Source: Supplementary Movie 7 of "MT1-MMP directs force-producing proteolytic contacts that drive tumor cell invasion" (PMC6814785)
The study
The authors plate invasive human MDA-MB-231 breast cancer cells on fibrillar type I collagen and study how invadopodia, the actin-based, matrix-degrading structures of these cells, are organised, how they change over time, and how they act mechanically on collagen fibers.

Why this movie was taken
It is one of a set of drug-addition movies testing which parts of the cytoskeletal machinery matter for invadopodia. Cells express Tks5-GFP (green), a scaffolding protein that marks invadopodia; the thin layer of fluorescently labelled type I collagen is magenta. Filming starts in complete medium without drug; Y27632 (20 µM), an inhibitor of the kinase ROCK that blocks phosphorylation of the myosin regulatory light chain, is added 15 min after the start. A label in the frame names the drug. Single merged panel, spinning-disk confocal, one image per min for 1 h; clock in hr:min. Scale bar 10 µm.

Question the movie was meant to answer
What do the Tks5-positive structures and the collagen do before and after ROCK is inhibited, and does their behaviour differ between the two periods?

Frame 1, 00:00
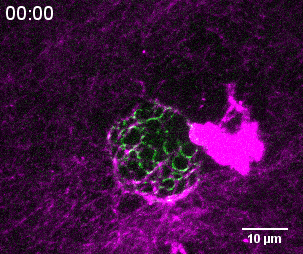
A single MDA-MB-231 cell sits on a thin collagen I mat and is already well into remodelling it, with no drug present yet. Tks5 is the scaffold that helps assemble invadopodia. From other work, it links the membrane to N-WASP and Arp2/3-driven branched actin, while the transmembrane protease MT1-MMP is delivered to the same sites to cut collagen. On fibrillar collagen, invadopodia form along the fibers they contact, so their shape follows the matrix.

Here Tks5 lies in arcs and nearly closed rings, roughly 2–4 µm across, packed under much of the cell. Collagen strands run along many of them, while the ring interiors are collagen-poor. Dense collagen borders the cell, especially along its lower edge, as if fibers had been displaced outward and bundled. Cleavage probably also contributes to the clearing, but one frame cannot separate cutting from pushing, or show whether the rings are growing. The very bright mass touching the cell is a collagen clump, possibly pre-existing.

The force on the fibers could come from actin polymerizing against them or from myosin II contraction. Inhibiting ROCK at 15 min should lower myosin activity: if rings keep opening and moving collagen, ROCK-driven contractility is not essential.

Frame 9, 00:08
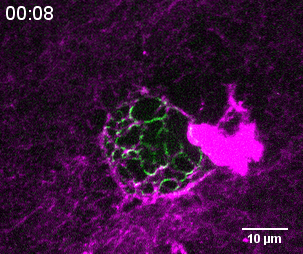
With ROCK still uninhibited, the cell enlarges its invadopodial openings and bends the collagen between them, answering the earlier question of whether the rings grow. The clearest case is the compartment at the cell's upper margin, which widens from about 4 to 7 µm in 8 min. A Tks5- and collagen-bearing partition beside it is lost around minutes 5–7, so the gain is partly fusion of neighbouring openings. Near the clump, another ring widens while parts of its Tks5 rim fade, so the scaffold turns over as the opening grows.

Tks5 arcs stay on the collagen at the edges of the openings. The straight diagonal fiber across the lower half becomes scalloped around one such arc, which fits local outward pushing, probably by Arp2/3-driven actin. Disappearance of the partition suggests MT1-MMP cleavage or rupture, though fiber movement out of focus could look similar. The bordering collagen also shifts outward in places. Myosin II pulling remains possible; this is the pre-drug baseline.

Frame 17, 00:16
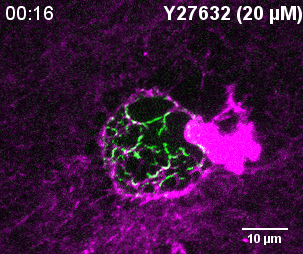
Before the drug, the cell keeps opening the matrix. The upper-margin compartment lengthens from about 8 to 10 µm as the collagen strand crossing its right end merges into the rim or is lost. Its lower Tks5 arc persists, while the ring beside the clump loses its closed outline by about minute 12, so ring growth and dismantling run side by side.

Within about a minute of Y27632, Tks5 becomes sharper and brighter in short, curved segments, especially beneath the cell's centre, where it had been diffuse. A few segments are already visible at minute 15. The upper opening reaches about 11 µm, and the angular lower-left border rounds out. Loss of ROCK-driven cortical tension could let the border relax and favour Arp2/3-driven actin assembly at invadopodia. However, a focus shift during drug addition could also sharpen both signals, so only persistence would make this a convincing response. So far, Tks5 structures have not collapsed, but exposure is too brief to rule out myosin's contribution.

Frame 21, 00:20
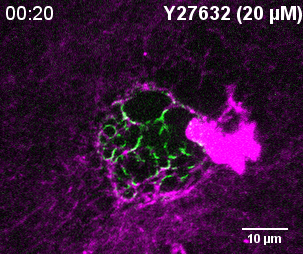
With ROCK inhibited for about five minutes, the cell still assembles invadopodia and opens the collagen, so these activities have not stopped with the drug. At the left margin, a Tks5 arc closes into a ring by minute 17 and widens from roughly 2.4 to 3 µm, while another ring takes shape at the lower-left corner by minutes 19–20. The upper opening deepens by about 1 µm and rounds up. Actin polymerization along the Tks5 rims could supply this push, with MT1-MMP weakening the fibers.

Dismantling continues alongside: the straight Tks5 arc beneath the upper opening breaks up by minute 20, and central segments shorten or fade. Central Tks5 has slipped from its peak at minute 16, yet the area it fills brightly is still about twice that before the drug. Collagen under the centre brightened at the same moment and has already fallen back, so a focus change probably explains part of the jump but less easily the part of the Tks5 gain that remains.

The dense collagen along the lower edge loosens into separate strands while the left border moves outward about 1 µm, probably as myosin tension falls and the cell spreads. Local cleavage could also loosen the bundle, and residual myosin activity cannot be excluded.

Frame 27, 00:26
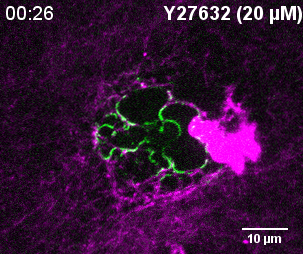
Five to eleven minutes into ROCK inhibition, the cell reorganizes its invadopodia from scattered short segments into fewer, longer arcs around larger openings. Beside the collagen clump, the short Tks5 segments disappear or merge from about minute 22. By minutes 25–26 a smooth Tks5 arc lines the lower side of a cleared compartment roughly 8 µm across, and the collagen strand beneath it bows outward. That rounding fits actin assembly pushing outward along the arc, with MT1-MMP probably removing or weakening the strands that cross the opening. Whether the segments coalesced or were dismantled and rebuilt is unclear.

Above it, a new curved Tks5 arc extends toward the clump on little visible collagen. The upper opening lengthens to about 12 µm as its left end advances.

Tks5 is lost elsewhere: the lower-left ring and nearby segments fade, and the left-margin ring breaks open by minute 26. Assembly and turnover thus continue, arguing against a strict need for ROCK-driven contractility, although residual myosin activity was not measured.

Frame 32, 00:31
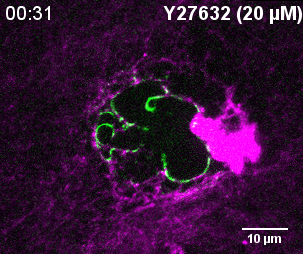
Eleven to sixteen minutes into ROCK inhibition, the cell fuses its separate openings into one cleared space about 19 µm long beside the clump. The new Tks5 arc sweeps upward across the small upper compartment, lies against its far rim by minute 28, then shortens within a minute into a loop, leaving a curled hook by minute 31. That quick folding probably reflects loss of an anchorage, with stored bending or one-sided actin growth curling the free end. The central Tks5 segments fade as the partition disappears, which also opens the way to the upper-margin opening.

The lower Tks5 arc moves more steadily, outward about 2 µm, squeezing the small ring beneath it against the bordering collagen. This fits continued actin-driven pushing, though relaxation of the fibers could help. The left-margin ring keeps a gap in its lower wall, yet it still widens from about 3 to nearly 4 µm, so a complete Tks5 ring is not needed for an opening to grow. Expansion therefore persists, and this fusion resembles the pre-drug behaviour on a larger scale.

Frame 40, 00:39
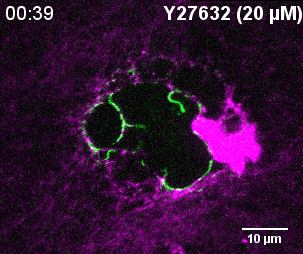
Some 16–24 minutes into ROCK inhibition, the cell still enlarges its cleared area at about the pre-drug rate, while its left border moves out several times faster than it did before the drug. At the left margin, the small Tks5 ring merges within one minute with the compartment just above it: the ring's upper wall vanishes, the arc above becomes the new roof, and the opening measures about 5 by 8 µm. It then grows steadily to about 9 by 11 µm while the collagen border moves outward roughly 2.5 µm. The jump probably follows cutting or slipping of the strand between the two. The slower phase fits actin assembly along the collagen-backed rim, although spreading after loss of contractility could help.

The lower arc advances nearly 2 µm against the bordering collagen, while its free inner end loses Tks5.

The hooked arc uncurls by minute 32, swings into the opening about its collagen-rich base, then buckles into an S by minute 39. Thin collagen lies along parts of it, including near its tip, so Tks5 and a loose fiber appear to move together as one flexible strand, held at one end. Continued actin growth or membrane forces could bend such a strand once its other end has no anchorage.

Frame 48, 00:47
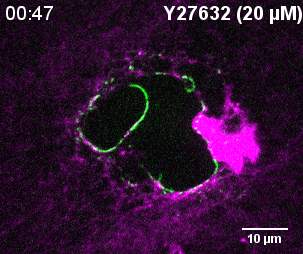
Twenty-four to 32 minutes into ROCK inhibition, the cell stretches its left ring into an elongated compartment, from about 11 to 17 µm long. The outer collagen border moves only about 1 µm, while the partition facing the large cleared space bulges several micrometres into it. That asymmetry fits actin pushing most effectively where little collagen resists. The step around minutes 40–42, when the ring incorporates the upper part of the partition, suggests a tether was cut or released, so fiber recoil may contribute. The side branch on the partition shortens and disappears by minute 46. Tks5 then ends near the top of a smooth arc, but a collagen strand, thick below and thin above, runs along the arc and on to the rim. The partition is therefore still tethered, and its thin upper part is probably stretched.

The hooked arc closes into a loop, kinks, and by minute 44 its outer piece lies apart from the rim with a speck of collagen on it. A minute later a thin Tks5 strand joins this piece to the rim nearer the clump, and by minute 46 it has folded into a small loop there. The fragment probably stayed tethered and was drawn back to the rim, though new assembly there is possible. The upper rim advances about 2 µm and regains Tks5, whereas the lower arc moves less than 1 µm against the dense bordering collagen.

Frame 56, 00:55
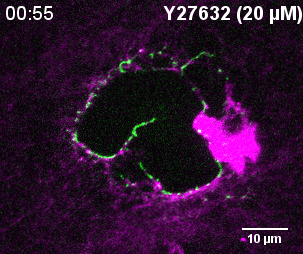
Thirty-two to 40 minutes into ROCK inhibition, the partition ruptures and the cell joins its left compartment to the main cleared space, giving one opening about 29 µm at its longest. At minute 48 the arc is still whole and about 16 µm long, but Tks5 and collagen both thin out at one point near its top. By minute 49 it has parted there. The lower piece, about 8 µm long, springs into the space, and a Tks5 hook appears at once on the upper rim, probably the recoiled upper piece. So fast a recoil means the Tks5–collagen strand was under tension. Local cleavage by MT1-MMP could have weakened it, though stretching alone might break a thinned fiber.

Afterwards the released piece hardly moves its base but develops a sharp kink by minutes 52–53. Collagen runs along it to the tip, so Tks5 stays on a fiber that no longer bears load. The small loop on the upper rim unfolds outward into a Tks5 strand about 7 µm long by minute 53.

The bordering collagen still moves outward 1–2 µm at the left and lower-left, compatible with continuing actin push or cell spreading. Expansion therefore persists, although residual myosin activity remains unmeasured.

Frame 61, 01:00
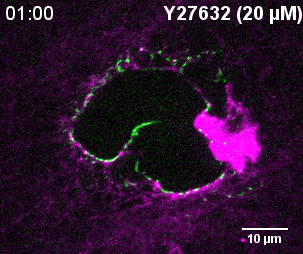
Forty to 45 minutes into ROCK inhibition, the cell is still pushing its cleared space outward. The left and lower-left collagen borders move nearly 1 µm further, with Tks5 along them. Near the clump, the lower arc's rounded corner gives way between minutes 57 and 58: Tks5 on the clump side is largely lost and the rim flattens toward the clump's underside. That step suggests a local attachment was cut or slipped, whereas the rest of the lower arc barely moves against dense collagen.

The ruptured arc, still carrying thin collagen, softens its kink and its tip reaches about 1 µm further, consistent with bending relaxation or added growth. The lower arc's inner end turns into a small hook, and the upper Tks5 strand breaks into puncta, so turnover continues.

Overall, rings enlarge, fuse and turn over both before and after the drug, only on a larger scale later. ROCK-driven contractility therefore seems dispensable here, favouring actin pushing plus proteolysis, though neither was directly tested, and this is one cell without a measure of residual myosin activity.

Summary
The MDA-MB-231 cell builds Tks5-scaffolded invadopodia along collagen fibers and opens the matrix between them. From other work, TKS5 binds N-WASP and so links to branched actin (PMC7480108), and invadopodia push fibers by actin polymerization while MT1-MMP softens them (PMC8425857); neither was imaged here. At 00:00 Tks5 forms many arcs and rings 2–4 µm across. Before the drug, rings widen, neighbours fuse and fibers bend, and the upper compartment reaches about 10 µm. With ROCK inhibited, short central Tks5 segments brighten at 00:16, partly perhaps through focus, and fade slowly as fewer, longer arcs form by 00:26. Openings fuse into a space about 19 µm long beside the clump by 00:31. At 00:48 to 00:49 the partition to the left compartment snaps, leaving one opening about 29 µm long. Steady widening thus alternates with abrupt steps, probably when strands are cut or slip. Bordering collagen moves outward until 01:00, fastest where the matrix is sparse. Released Tks5–collagen strands curl, kink or fold back onto the rim. The simplest model is actin pushing fibers that proteolysis has weakened.

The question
The movie answers this largely for one cell. Tks5 rings and arcs enlarge, fuse and turn over while collagen is displaced, both before the drug (00:00 to 00:15) and after it (00:16, 00:31, 00:47, 01:00). The cleared area grows from roughly 110 to 180 µm² before it and to about 360 µm² by 01:00, near 5 and 4 µm² per minute, so expansion does not visibly require ROCK-driven contractility. Locally the pace differs: the left border speeds up nearly threefold, while the upper rim slows. Companion movies fit this: rings also enlarge over the hour in an untreated cell and after blebbistatin, whereas with the Arp2/3 inhibitor CK-666 the openings stop growing and Tks5 breaks into short pieces. The pattern does change here: many small rings become a few long arcs around one opening. The blebbistatin cell also ends with one dominant opening, whereas the untreated cell keeps many separate rings, so lower tension may favour fusion, but starting states differ and each is one cell. Residual myosin phosphorylation was not measured.

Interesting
First, the partition thins at one point, then snaps within a minute into two recoiling pieces (00:48 to 00:49), and collagen runs along the released piece to its tip. The Tks5–collagen strand seems to store tension even with ROCK inhibited, which actin pushing from within the compartment could load. I am fairly confident of the rupture, less of the source of tension. Laser-cutting such strands with and without Y27632, with actin labelled, would compare recoil.

Second, the border advances little against the dense lower collagen but several micrometres where resistance is low. Invadopodial growth may be limited by fiber load. Confidence is moderate, because local protease activity could differ too. Varying collagen crosslinking, with and without an MMP inhibitor, would separate these.

Third, by 00:47 and 01:00 Tks5 lies on collagen beyond the upper rim, and by 01:00 also in the collagen below the clump. The cell may be spreading and seeding a new outer set of invadopodia; the blebbistatin cell does something similar. Confidence is low to moderate, as some puncta could be remnants or vesicles. A membrane marker with cortactin and MT1-MMP, plus vehicle controls, would tell.

